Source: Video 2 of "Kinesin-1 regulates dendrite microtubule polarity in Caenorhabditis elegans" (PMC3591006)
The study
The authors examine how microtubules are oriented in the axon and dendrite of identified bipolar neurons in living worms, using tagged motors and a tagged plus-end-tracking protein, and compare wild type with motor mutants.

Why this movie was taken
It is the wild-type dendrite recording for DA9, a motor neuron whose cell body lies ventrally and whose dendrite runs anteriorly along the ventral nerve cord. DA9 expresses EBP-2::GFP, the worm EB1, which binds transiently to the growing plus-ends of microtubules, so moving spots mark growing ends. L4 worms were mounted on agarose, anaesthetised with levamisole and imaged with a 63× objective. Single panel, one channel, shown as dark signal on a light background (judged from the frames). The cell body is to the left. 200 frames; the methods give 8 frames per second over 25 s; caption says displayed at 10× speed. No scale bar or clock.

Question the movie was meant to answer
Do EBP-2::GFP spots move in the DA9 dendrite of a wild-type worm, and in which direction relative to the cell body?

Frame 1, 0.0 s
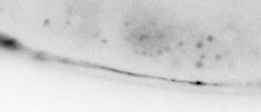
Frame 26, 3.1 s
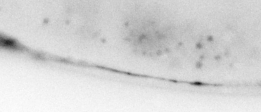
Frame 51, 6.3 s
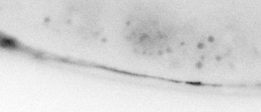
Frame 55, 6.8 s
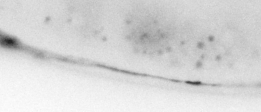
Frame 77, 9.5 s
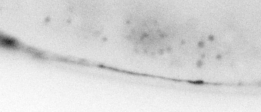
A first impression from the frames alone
One EBP-2 accumulation lasts the whole recording, sends out an inward comet and probably receives another. Seen: the focus keeps its place in the dendrite for 25 s apart from slight sliding. It repeatedly changes length and shape, releases a comet toward the cell body, and is reached on its outer side by a second inward-moving spot. Known: EB1-family proteins exchange quickly and mark growing ends, so one steadily growing end cannot stay put. Inference: the site may be a cluster of short-lived ends, a local nucleation or anchoring site, or a swelling filled with unbound protein. The notes say similar accumulations occur in companion recordings, so the feature may be general; it is not explained by the background.

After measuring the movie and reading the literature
Stationary bright EB1 patch in a worm dendrite
In one worm dendrite a bright patch of a microtubule-tip marker stayed in place for 25 seconds, changed length and gave off one spot toward the cell body, but the movie cannot show whether microtubules are made there or the marker simply collects there.

The tests that would decide what this patch is (a cytosolic or membrane marker, tubulin, a minus-end marker, bleaching, longer recording) cannot be run on a one-channel 25 s movie. What follows concerns one focus in one wild-type DA9 dendrite.

EB1-family proteins sit briefly on growing microtubule ends, so a bright EBP-2 patch that does not travel needs explaining. The patch is real. After registering frames on gut granules it stays at x≈196 in all 200 frames, with total signal within about 5%. It is not rigid: its length roughly doubles over the first 50-60 frames while its peak falls. Constancy is not strict; above the local shaft its signal rises 22%. Part of the change is mundane. The dendrite slides up to 2.75 px and focus softens, with length and width correlated at 0.85. Neither seems large enough for the doubling.

One comet leaves. A shoulder on the cell-body side separates near frame 110 and moves inward at 1.2-1.4 px/s until the end, carrying about a fifth to a third of the patch's signal. The claimed arrival on the outer side is not established: one faint spot appears beside the patch near frame 150, shifts about 2 px and fades. The first reader missed one spot moving outward early on.

Are such patches comet sources? Stationary foci appear in 2 of 4 other movies, and one PHC focus sends off an inward comet much as here. But only 1 of 7 new inward PHC tracks starts at a focus, about chance; adding this movie gives 2 of 9, and one further start was visible by eye. In the mutant one comet enters a focus and movement reappears beyond it. These counts neither show nor exclude enrichment.

The source passages never discuss the foci, though Fig. 2 shows them as unmarked lines in PHC. The nearest known result is the organising centre in growing worm dendrites, which emits comets far more often and whose gamma-tubulin complex is absent near mature PVD tips. Immobile PTRN-1 puncta overlap the beginning of some EBP-2 movements, and wild-type DA9 has few distal comets.

Best reading (inference): a fixed accumulation, a thicker stretch or an anchored cluster, with a few ends growing in or beside it. A persistent organising site at L4 remains possible but rests on one release. The observation holds in part, the mechanism is untested, and interest is modest.

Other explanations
(a) Local nucleation or minus-end anchoring site emitting comets, 20%. For: 1 comet leaves here, 1 clearly leaves PHC focus x=325 at f60-100; a tip MTOC exists in growing dendrites, with GIP-2 also near the tip of outgrowing DA9. Against: 1 release in 25 s versus 0.44 comets/s in the PVD growth cone; GIP-2 absent near mature PVD tips; starts not evidently enriched at foci; these are L4 worms, long after DA9 dendrite outgrowth in L1.
(b) Pausing or crowding zone where a few growing ends overlap, 15%. For: focus equals only about 3-5 comets of signal; the 22% rise above shaft; edges move separately; a Video 5 comet slows at a focus. Against: 0 comets seen to enter and stop here; total with shaft is nearly flat.
(c) Optical artefact, drift, or another cell's structure, about 5%. For: softening focus, sliding up to 2.75 px, length-width correlation 0.85. Against: doubling exceeds blur, and the comet moves far beyond the sliding.
One steadily growing end staying put is excluded by known EB1 behaviour (established knowledge).

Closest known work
Nearest: PMC7375809 (passages read): EBP-2 comets emerge in both directions from one region near the tip of the growing PVD dendrite, with gamma-TuRC; GIP-2 also near the tip of outgrowing DA9. Same: a discrete dendritic site giving inward comets. Differs: frequent emission, growth-cone stage, GIP-2 absent near mature PVD tips. Left as new: only that one L4 DA9 dendrite held a persistent EBP-2 patch and released one comet.
PMC3932522 (passages read): immobile PTRN-1 puncta in dendrites including PHC; authors call their overlap with the beginning of EBP-2 movements suggestive of nucleation. Differs: minus-end marker, not a standing EBP-2 patch.
PMC5399302 (passages read): same neuron; wild-type DA9 has fewer comets in the distal 5 µm and almost none at the tip; dynein damps dynamics there. No persistent EBP-2 focus in the passages read.
PMC9714909 (passages read): distal growth in both directions in developing PVD, not detected in mature neurons.
PMC7067398 (abstract opening only): nucleation sites concentrated at fly dendrite branch points.
PMC3591006: source paper.

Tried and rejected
Saturation, duplicated frames: none. Drift corrected on granules; remaining sliding up to 2.75 px. Bleaching: focus and shaft totals both fall about 3%, uninformative. Defocus: partial contributor. Enrichment of starts at foci: 1 of 7 in Video 3, 1 of 2 in Video 2, 2 of 9 pooled; too few. The detector found the obvious comets in Videos 2, 3 and 5 but is weak beside a bright focus and missed at least one start seen by eye. Ridge tracking of the outer spots failed, so only residual centroids are used. Not possible here: emission rate per site, swelling test, protein exchange, position relative to the dendrite tip.

